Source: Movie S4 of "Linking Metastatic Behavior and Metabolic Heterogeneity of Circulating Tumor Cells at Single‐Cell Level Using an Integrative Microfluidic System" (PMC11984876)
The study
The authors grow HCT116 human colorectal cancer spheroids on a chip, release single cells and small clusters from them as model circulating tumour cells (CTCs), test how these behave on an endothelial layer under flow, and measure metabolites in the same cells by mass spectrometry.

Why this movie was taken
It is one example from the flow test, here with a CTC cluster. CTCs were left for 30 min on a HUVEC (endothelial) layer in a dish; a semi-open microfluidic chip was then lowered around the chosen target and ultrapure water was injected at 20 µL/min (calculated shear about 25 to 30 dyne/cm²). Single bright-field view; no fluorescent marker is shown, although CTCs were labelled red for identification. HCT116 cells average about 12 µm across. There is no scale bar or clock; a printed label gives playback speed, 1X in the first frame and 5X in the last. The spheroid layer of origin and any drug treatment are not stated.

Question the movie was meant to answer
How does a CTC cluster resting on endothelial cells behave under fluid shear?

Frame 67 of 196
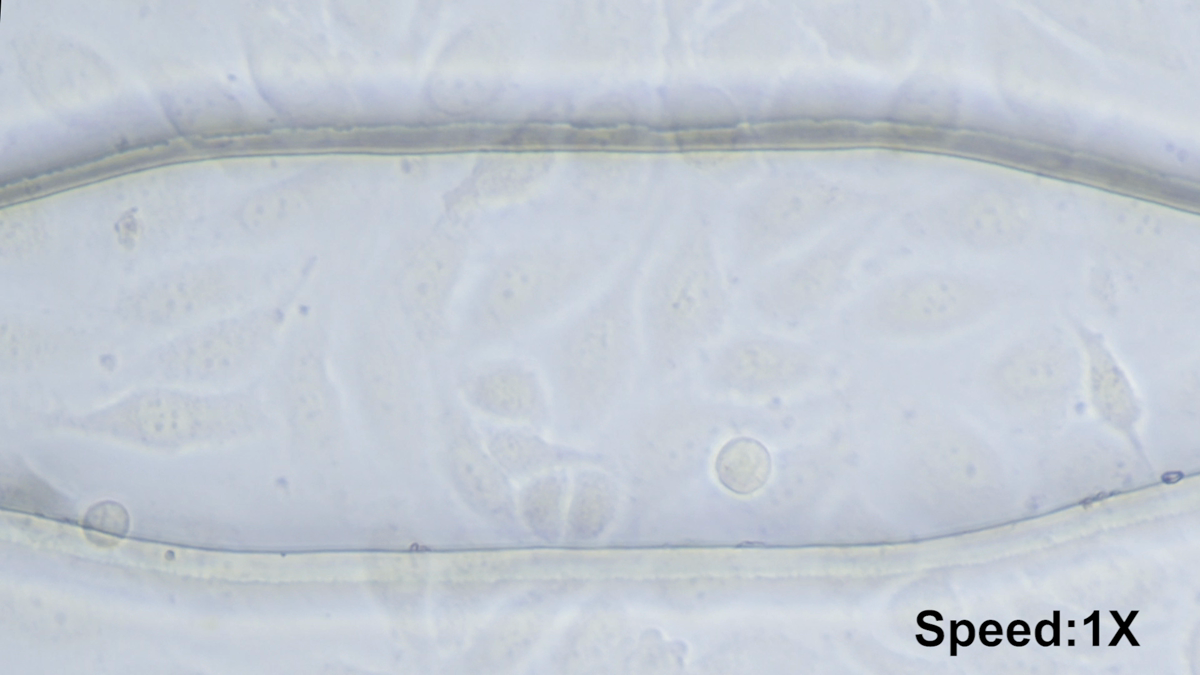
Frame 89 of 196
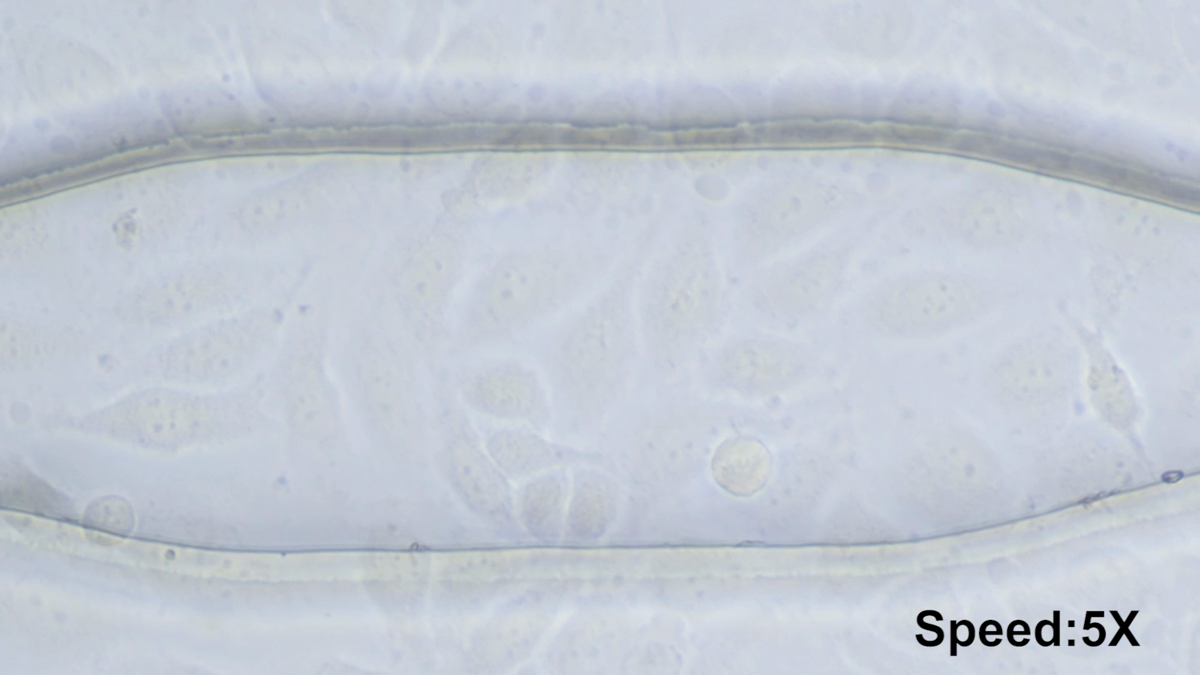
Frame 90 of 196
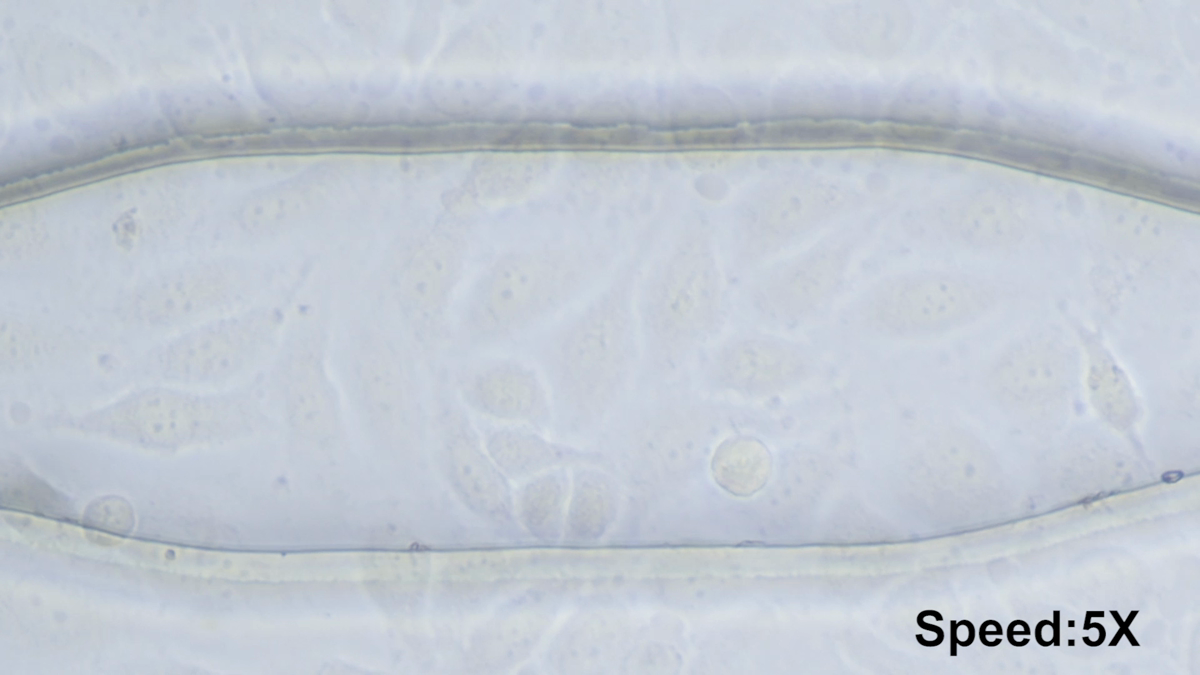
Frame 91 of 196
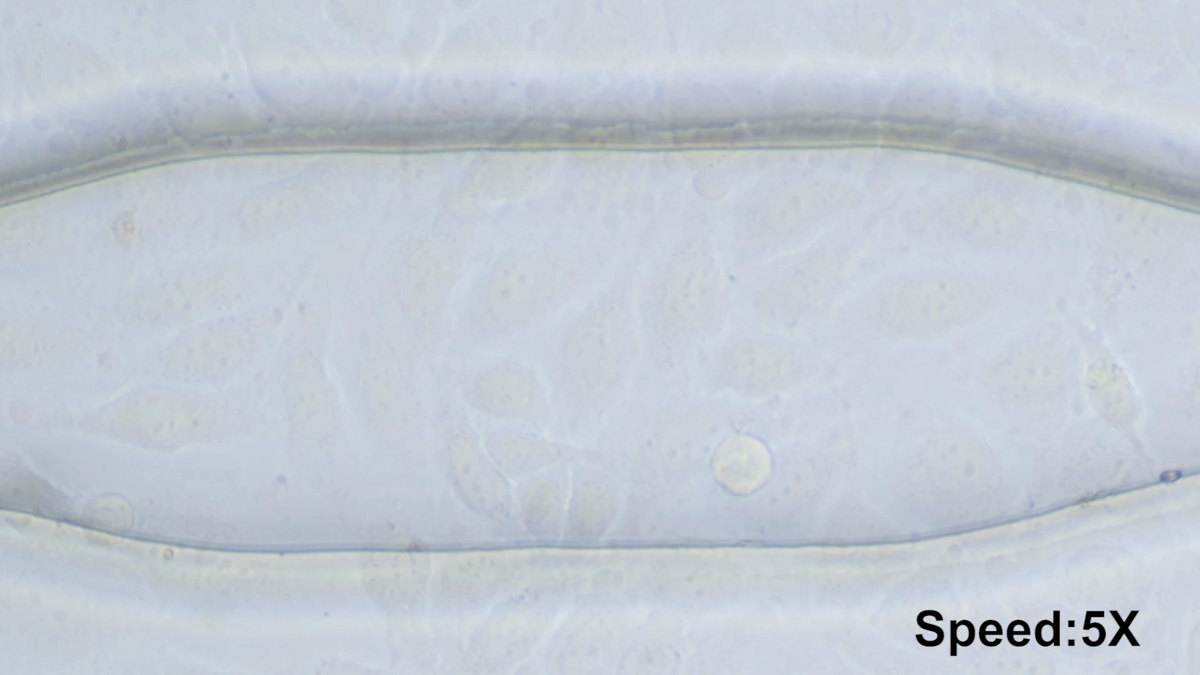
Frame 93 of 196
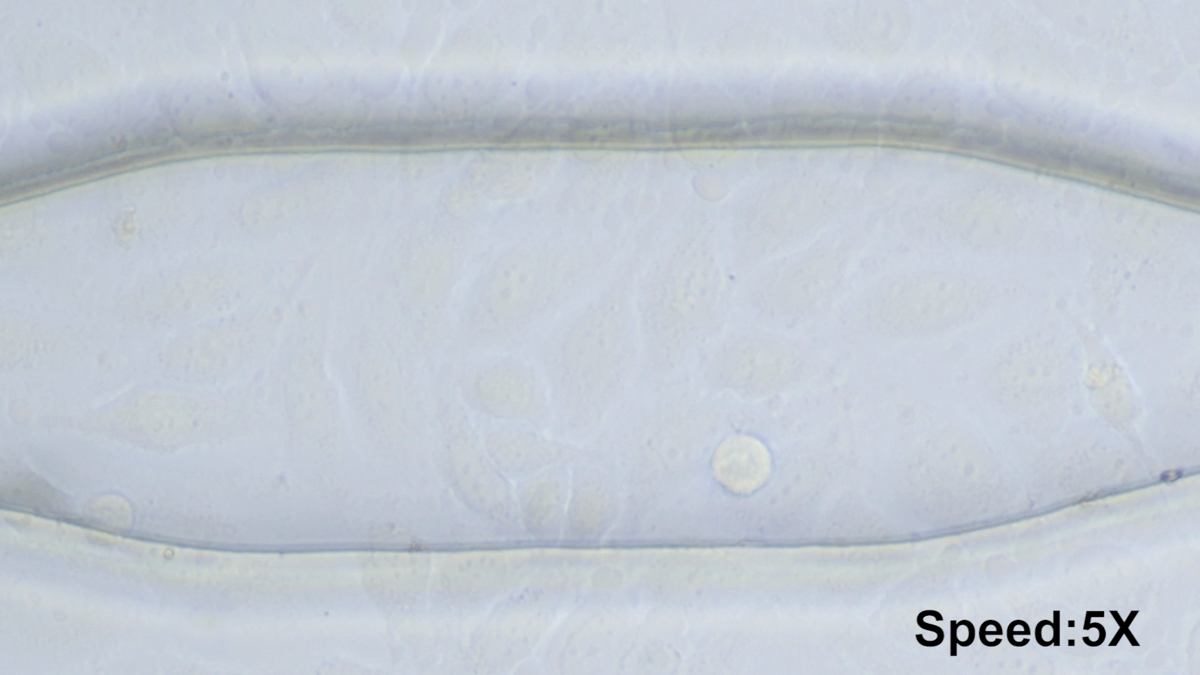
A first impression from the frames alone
Adhesion holds first and fails slowly later: creep starts late and tends to speed up. Seen: the cell holds its place from frame 45 to about 100, then moves toward the spindle-shaped HUVEC by about a twentieth, then 6%, nearly a tenth and just over a tenth of its width in successive equal intervals, with no slowing at the end. Playback stays labelled 5X, so the trend is not a speed-label artefact. Inference: if the flow is constant, a late and accelerating yield suggests progressive loss of bonds or weakening of the cell or its substrate, not simple elastic stretch. A short flow test would score this cell as stably adherent and miss the slow yielding.

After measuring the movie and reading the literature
Held tumour cell swells, then slips downstream
After its partner is washed away, one tumour cell stays put while swelling in a pure-water stream and then slides downstream at a rising speed; the swelling may weaken its grip, but that cause was not tested.

The question was whether the tumour cell left behind after its partner is swept away first holds and then yields. In this one cell it does. Its centre stays within about 1.5 px in x from frame 44 to 100, apart from small jumps at the speed cut and refocus, then travels 22.7 px downstream by frame 196, a third of its diameter. Nearby HUVEC landmarks move at most about 1.3 px. The rear edge follows by 17 px and interior texture moves with the outline, so the cell slides rather than stretching or rolling. Speed roughly doubles, then dips in the last interval, which corrects the first reader.

The first reader missed that the cell swells, from 27.5 to 34.6 px in radius, beginning before the slip. The fluid is ultrapure water, and a round cell sheltered under the wall swells too. Published CHO cells in distilled water become vesicle-like, a state with minimal substrate attachment.

Hold with swelling and then late creep appears in 3 of 5 movies: this one, the cluster of Movie 3, and the half-flow cell of Movie 5. Movies 1 and 2 do not show it: the first rolls off early, the second rolls, nearly stops and is lost.

The cause is untested. There is no isotonic control, pressure record or view of the contact. Osmotic weakening plus shear is my best guess at about 50%. Several measurements count against a simple link. Movie 5 swells for most of its length with little downstream motion. In Movie 3 one cell's radius is flat while it accelerates. In the main movie, radius growth is steady while speed rises. Cells in Movies 1 and 2 move before much swelling. Swelling is thus neither sufficient nor necessary for movement; it may lower the threshold. Force-driven bond loss alone, the paper's view, remains a serious rival at about 30%, and rising flow is not excluded. The duplicate-frame fraction also drops late in the 5X section, which could distort the apparent acceleration.

The paper describes cells that stop, enlarge and detach, and credits tangential force. Fig 3F(g) shows the enlarged, slightly shifted cell at 60 s without comment. I did not view the Fig S11 image in the Word supplement. What remains new is a measured time course of a known kind of adhesion failure, and a caution that residence time in this assay may partly reflect exposure to pure water.

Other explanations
1. Force-driven bond loss with load sharing, without an osmotic part (the source paper's view): about 30%, and likely a contributor in any case. For: predicts a delay then acceleration, cooperative load sharing is described in PMC6857480; fits acceleration after swelling has flattened in Movie 3. Against: does not explain the swelling of the sheltered neighbour. 2. Rising flow: about 12%. For: no pressure record; abrupt shift near frame 88 of Movie 3. Against: partner lost early, so flow was already strong; late creep in three separate movies. 3. Time-base change inside the 5X section: about 4%. For: duplicate-frame fraction falls from 0.47 to 0.05-0.16 after about frame 139. Against: no later label step, steady radius growth, speed already rising before then; duplicates may be encoder skipping. This could distort the rate of acceleration but not the displacement. 4. Drift, focus or parallax: about 2%; refocus precedes the creep and landmarks are fixed. 5. Active migration or elastic stretch: about 2%; trailing edge follows and speed rises.

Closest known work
Nearest: PMC7750460 (opened by keyword passages): CHO cells in hypotonic media and distilled water swell, become vesicle-like and lose substrate attachment. Same: water swelling and weakened attachment. Left as new: the time course of a tumour cell on endothelium under flow, holding, swelling, then sliding with rising speed. PMC10579240 (opened): mild hypotonic shock lowers C2C12 traction, later decline attributed to possible partial detachment; no flow. PMC6857480 (opened): review of shear de-adhesion, drag as stress times R squared, load sharing, peel-off and lift-off; no osmotic case in the passages read. PMC13115945 (opened, keyword passages only): tumour cell rolling and arrest under shear; my keywords returned no creep. Not opened, abstracts only: PMC11592243, PMC7013535, PMC13597639, PMC5731883.

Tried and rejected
Landmark drift as the cause: rejected. Swelling about a pinned rear edge: rejected, trailing edge moves 17 px. Rolling: rejected. Drag growth alone under R-squared scaling: insufficient, though speed/R-squared falls in the last bin (3.04 to 2.51). A bright line at the lower left of the trailing edge in frames 160-196 may be a tether or a HUVEC border; not claimed. Left-wall neighbour fits fail at frames 96 and 140; trend only. My earlier statement that Movie 2 moves throughout was too strong: it looks nearly stopped in frames 70-90. Movie 1 and late Movie 2 tracks were cut off in the output and not re-read.

